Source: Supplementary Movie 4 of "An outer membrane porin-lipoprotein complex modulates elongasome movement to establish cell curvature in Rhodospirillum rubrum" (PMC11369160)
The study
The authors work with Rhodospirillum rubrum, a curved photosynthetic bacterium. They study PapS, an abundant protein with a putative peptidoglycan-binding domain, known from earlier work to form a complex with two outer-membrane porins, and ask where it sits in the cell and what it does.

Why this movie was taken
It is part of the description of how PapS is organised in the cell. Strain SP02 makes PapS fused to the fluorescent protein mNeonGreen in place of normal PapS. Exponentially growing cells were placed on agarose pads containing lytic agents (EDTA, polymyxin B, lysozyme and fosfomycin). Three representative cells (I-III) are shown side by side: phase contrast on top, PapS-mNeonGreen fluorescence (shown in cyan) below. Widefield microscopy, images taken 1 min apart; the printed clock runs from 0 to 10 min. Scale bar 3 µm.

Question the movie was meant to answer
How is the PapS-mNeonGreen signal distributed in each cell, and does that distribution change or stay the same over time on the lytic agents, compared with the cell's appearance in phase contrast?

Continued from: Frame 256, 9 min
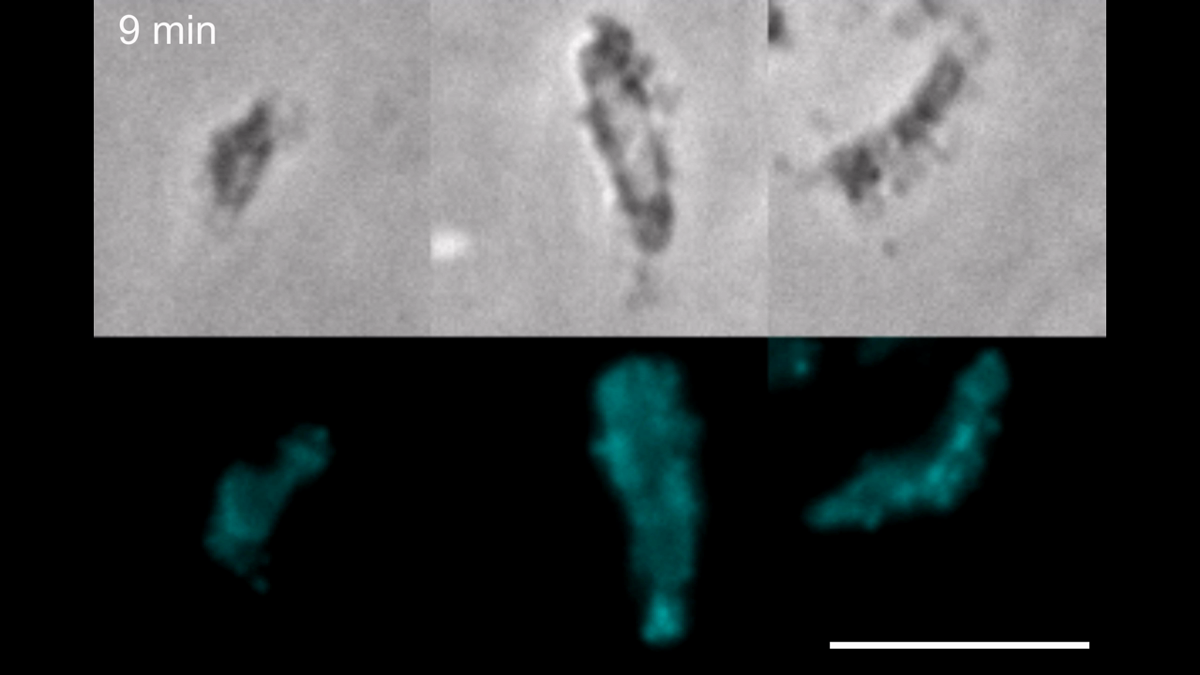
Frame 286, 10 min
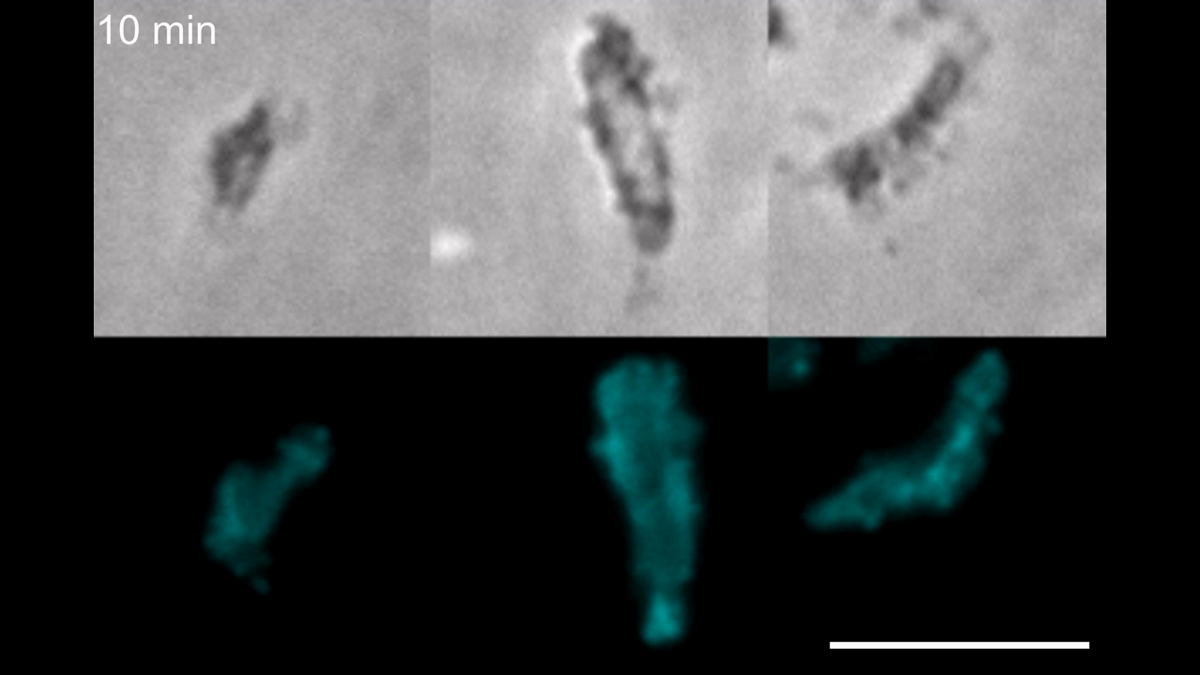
The remains made no visible advance in their last minute, so six minutes or more after bursting PapS-mNeonGreen still sits on all three ghosts. Cell II keeps its brighter upper flank and end clump, and cell III keeps its curve and bright patches. The speck at cell I's lower pole is still in place. Compared with 3 min, the summed signal is about two-thirds in cell I and nearly unchanged in II and III, so substantial loss is confined to one cell and was greatest at its lower pole after lysis.

Over the whole movie, the sharp outer-side band holds while the cells are intact and is lost at lysis, yet much of PapS stays with the remains, including pole regions where phase shows almost nothing. PapS therefore probably belongs to a slowly moving envelope assembly, not a soluble pool. Only a weak outer-side bias, about 1.1 to 1 along the middle, survives in cell III, so the ribbon-like order depends on the intact envelope much more than retention does. Whether porins, residual peptidoglycan or PapS self-association holds it cannot be told here.

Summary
*R. rubrum* holds its curved shape with a turgor-loaded peptidoglycan wall beneath an outer membrane, and PapS probably belongs to that envelope. From 0 to 3 min, the three followed cells resist the lytic agents: they stay phase-dark and curved, and PapS-mNeonGreen holds a sharp band on the outer side, switching flanks in S-shaped cell II. A neighbour beside cell III fails earlier, between 1 and 2 min.

Between 3 and 4 min all three cells lyse, probably as the weakened wall yields to turgor. They lose roughly 40–50% of their phase darkness; cell II widens and loses its midcell constriction. The PapS band breaks into a patchy, spread-out signal. Its peaks dim mostly because the label spreads over a larger area; the summed signal falls about 6% in cell I and does not fall in II or III. From 5 to 10 min the ghosts barely change in form. PapS stays on them, but cell I loses about a third of its 3 min signal by 10 min, most steeply at its lower pole, while II and III end near their 3 min level. PapS therefore behaves mostly as part of a slowly moving envelope assembly, although some release cannot be excluded.

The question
In intact cells PapS-mNeonGreen is clearly enriched along the outer curve and stays there (0–3 min). At lysis the distribution changes: by 4 min the ribbon-like band has become a patchy signal over the whole remnant, and the outer-to-inner ratio along the middle of cell III drops from about 2:1 to 1.1:1. That new distribution then stays nearly constant to 10 min, apart from cell I's lower pole, with a weak outer-side bias in cell III and a brighter upper flank in cell II. So the ordered pattern needs the intact cell envelope, while attachment to envelope remains largely outlasts it and the loss of dense cytoplasm. The movie does not show what retains PapS or, at one-minute spacing, how the band breaks up, and displayed brightness is only a rough measure of amount. There is no untreated or soluble-protein control in it. In the same study's bleaching experiment on an intact cell, the bleached half of a PapS-mCherry band did not recover in about 15 min, which supports a static band before lysis.

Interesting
First, PapS marks regions nearly empty in phase, such as cell I's upper pole and cell II's lower tip, and the signal reaches 0.2–0.3 µm past one original pole in all three cells. PapS may coat a relaxed, emptied outer-membrane sleeve. Confidence is moderate; test with an outer-membrane dye, a labelled porin and electron microscopy of ghosts.

Second, cell III's PapS-labelled remains keep their bend, while cell II's widen along their whole length, to nearly twice the original width just above midcell, and lose their S shape. A PapS-porin layer might retain curvature without turgor, but the agarose or uneven wall damage could explain this. Confidence is low; compare ghosts with and without PapS, released into liquid.

Third, intact cell III has much less PapS toward one pole, and cell I shows the same more mildly. In the study's growth movie one pole of a cell likewise stays brightest for over 10 h, so pole age or growth history is a candidate, though a pole tilted out of focus could contribute. Confidence is moderate for the signal difference and low for the cause; test with three-dimensional imaging and pulse-labelling of PapS and new wall through division.

